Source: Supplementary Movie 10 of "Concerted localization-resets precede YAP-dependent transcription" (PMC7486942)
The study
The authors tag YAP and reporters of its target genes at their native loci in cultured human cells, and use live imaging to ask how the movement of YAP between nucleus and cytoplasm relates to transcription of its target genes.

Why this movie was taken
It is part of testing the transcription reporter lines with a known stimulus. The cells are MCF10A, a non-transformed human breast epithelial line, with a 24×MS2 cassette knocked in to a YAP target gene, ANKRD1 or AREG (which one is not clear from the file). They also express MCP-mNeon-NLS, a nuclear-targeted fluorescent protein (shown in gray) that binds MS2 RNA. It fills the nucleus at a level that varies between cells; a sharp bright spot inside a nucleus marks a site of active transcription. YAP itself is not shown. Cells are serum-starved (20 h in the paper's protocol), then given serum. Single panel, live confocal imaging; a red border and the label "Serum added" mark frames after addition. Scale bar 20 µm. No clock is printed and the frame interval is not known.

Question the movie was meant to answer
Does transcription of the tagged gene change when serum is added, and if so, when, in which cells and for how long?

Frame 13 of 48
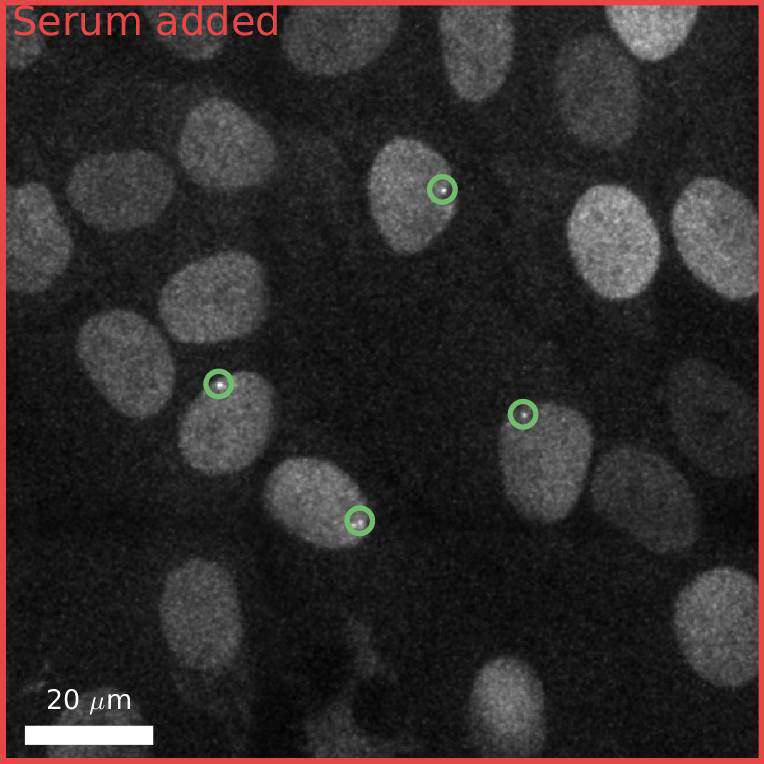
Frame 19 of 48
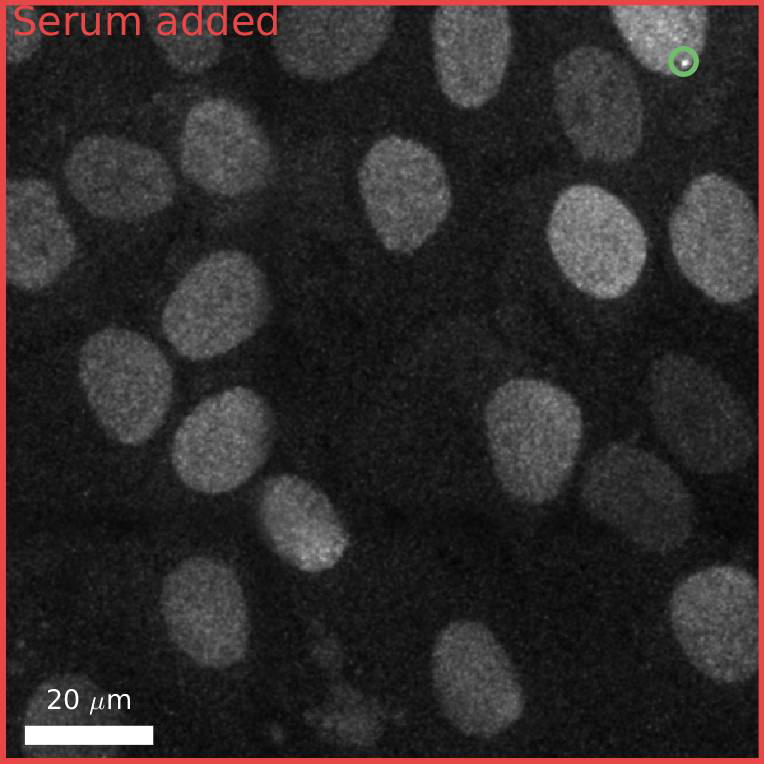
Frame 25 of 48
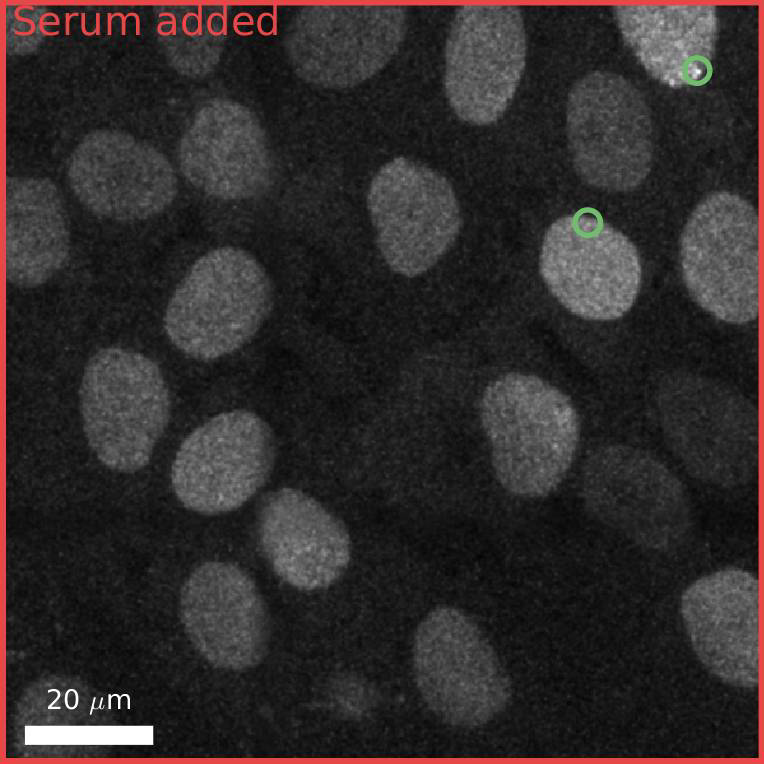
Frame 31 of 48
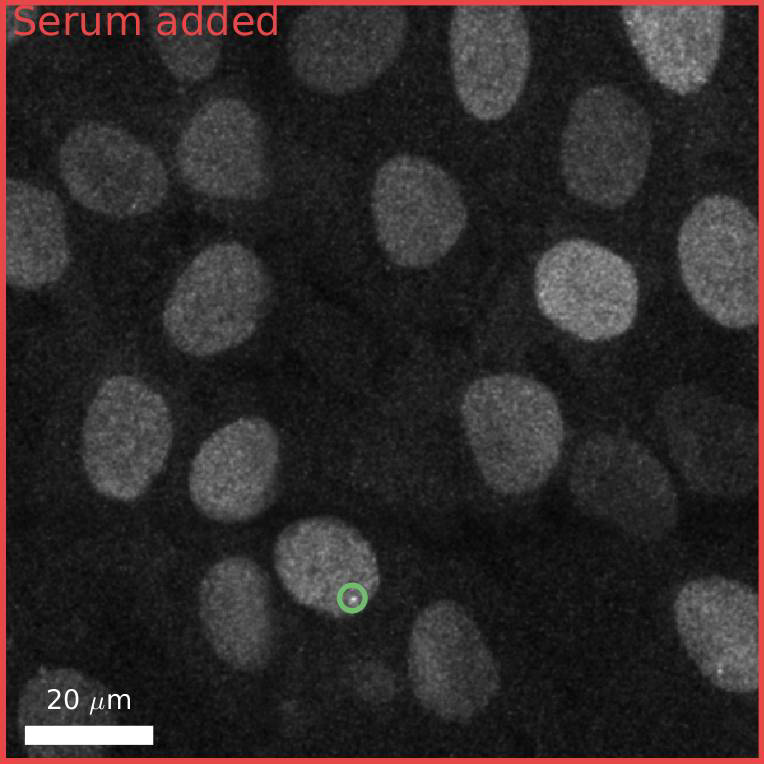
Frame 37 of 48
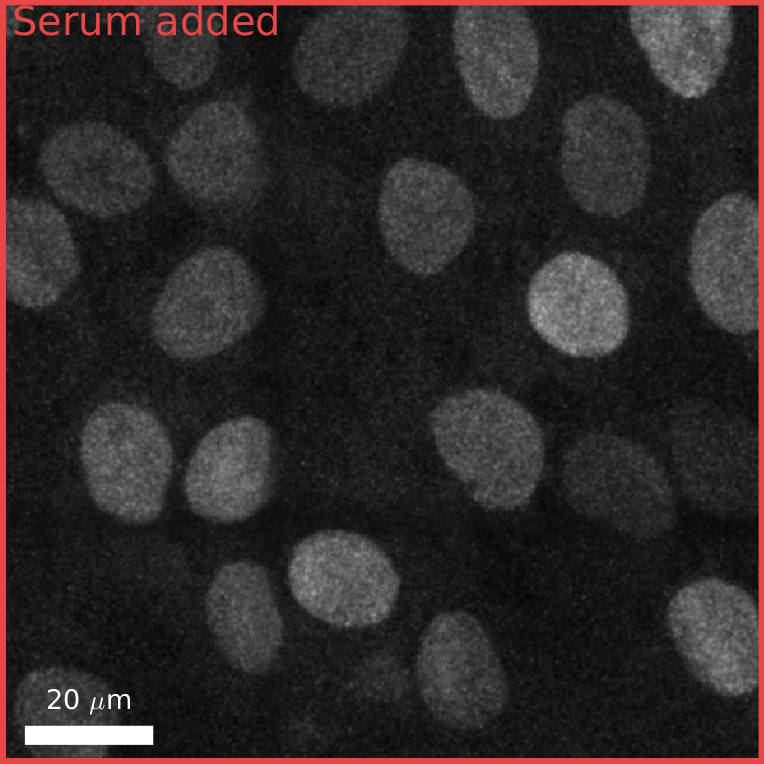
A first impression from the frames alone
The two most active cells show their spots in alternation. In the frames: both cells are marked at frame 17, but after that their clear spots hardly coincide. The elongated nucleus has the point at 18, the upper-right at 19, the elongated at 20, the upper-right at 21-29, the elongated at 30-33 and the upper-right at 34-36. The only exceptions are faint unmarked points in the elongated nucleus around 23 and 26 and a grain-level mark at 35. The swaps at 29/30 and 33/34 are almost frame-exact. Inference: the cells are not adjacent, so alternating promoters are unlikely. A focal plane that steps or tilts, showing one locus and then the other, would do it and would mean that many apparent bursts and re-firings are focus events. Chance is possible with so few switches.

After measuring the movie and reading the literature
Two active cells seem to take turns
After serum, the tagged AREG gene in two cells about 100 µm apart flickered and lit up together less often than expected for about two hours, but it was clearly lit in both at 4 of 24 frames, focus did not shift at the swaps, and similar apparent turn-taking turned up in 8 of 26 cell pairs of a sister movie, so independent flicker is the likeliest account.

What cannot be tested comes first. The raw z-slices are not available and there is no second AREG serum movie, so this concerns one pair of cells in one field, and its cause is inferred.

Serum makes the tagged AREG gene (the supplement names the line) flicker in a few MCF10A cells. The first reader saw the two most active nuclei take turns and suspected a moving focal plane.

The turn-taking is partly there. Measured at each locus with the drawn rings masked, the upper-right nucleus is bright at 19, the elongated at 20, the upper-right from 21 to 26 and weaker to 29, the elongated at 30-33 and the upper-right at 34-36. But both are lit at 4 of 24 active frames: 15, 16, 23 and 26, the last two unmarked in the elongated nucleus.

Is the low overlap more than chance? Within frames 13-36, about 7.6 shared frames would be expected. Allowing for the choice of threshold and sub-window, the shortage has p = 0.001-0.005. This goes against my reading. It does not allow for choosing the period, pair or pattern. Other measures are weaker: a strict threshold gives p = 0.16-0.58, and over all post-serum frames overlap is as expected, 4 against 5.

The sister movies do not repeat it. In the ANKRD1 serum movie, pairs scatter around zero, yet 8 of 26 reach this anticorrelation in some window and 8.7% of single windows do. That detector is approximate. In the thapsigargin movie, two strongly marked cells coincide in 7 of 24 frames, 6.25 expected.

A shared focus step is unlikely. The field's size, sharpness and brightness jump when serum goes in, so the measures work; at 29/30 and 33/34 they hardly move. One tilt outlier occurs at 17/18. Neither nucleus differs in sharpness, brightness or area between lit and dark frames. A locus moving in depth within its own nucleus remains possible.

I therefore favour independent pulsing, about 75%. The nuclei are about 100 µm apart and most AREG pulses in the paper's histogram, from other treatments, are in the shortest bin. The paper shows the population burst (Fig. 5g) and widely spread YAP responses to serum (Fig. 3e), but no pair comparison. Uncoordinated pulsing of distant cells is described in living pituitary (PMC4749562).

A practical caution remains: in these two nuclei the published rings miss some real spots and mark some weak ones, so their sequence is not frame-exact.

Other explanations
1. Field-wide focus step or tilt (about 4%). Against: at 29->30 and 33->34 field intensity changed 0.000/-0.014, sharpness -0.008/+0.019, area -0.002/+0.012 (log units). The serum-addition step 12->13 is detected as positive control: area +0.100 against sd 0.006, sharpness +0.068 against 0.019, intensity -0.035 against 0.013. No tilt outlier at 18->21, 29/30 or 33/34; one at 17->18 (intensity x-slope -3.7 robust units), which goes against me for that swap only. Area at 33->34 is about 2 sd but a tenth of the 12->13 step.
2. Each locus moving in and out of the imaged depth on its own (about 15% as a contributor to blinks). Against: in frames 15-36 own-nucleus sharpness, intensity and area do not differ between lit and dark frames (UR p = 0.33, 0.63, 0.57; EL p = 1.0, 0.77, 0.69). UR sharpness fell 0.049 at 29->30 and rose 0.112 at 33->34 in the direction a focus effect needs, but its scatter is 0.099, so -0.7 and +0.9 units; the UR measure is insensitive because the border cuts the nucleus. Locus motion inside a nucleus would not show in these measures, so this is not excluded.
3. Marking errors: rings miss EL at 23 and 26 and mark weak signal at other frames, but the main swaps survive ring-independent photometry.
4. Real mutual exclusion between the cells (about 4%): supported only by the within-window excess; no mechanism tested, no repeat.

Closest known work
Nearest opened: PMC4749562 (passages): prolactin transcription in living pituitary; the vast majority of cell pairs are uncoordinated in time, with positive correlation only at short range. Same: independent pulsing of distant cells. Differs: luciferase/GFP reporter over hours, tissue, no serum.
PMC7486942 (source, opened): same movie, pulsatile AREG transcription; no pair analysis.
Abstracts only: PMC13651875 (two MS2-tagged HIV copies in one cell uncorrelated in the basal state), PMC4547851 (single-allele bursts with refractory silent intervals), PMC3351450 (rapid MS2 pulses in embryonic stem cells).
Left as new: only an unreplicated, one-pair hint of exclusion for about two hours, which I do not claim as real. Searches found no report of alternating pulses in distant cultured cells.

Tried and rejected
Blind brightest-spot search missed spots under rings, such as UR 19; replaced by locus photometry. First segmentation failed, rewritten. Circular shifts of on/off states are too few in short windows; added hypergeometric, run-shuffle and block-permutation tests corrected over windows and thresholds. The last went against pure chance and is reported as such. Focus tested by field steps, tilt, own-nucleus steps and lit-versus-dark comparison. Raw z-slices are unavailable.

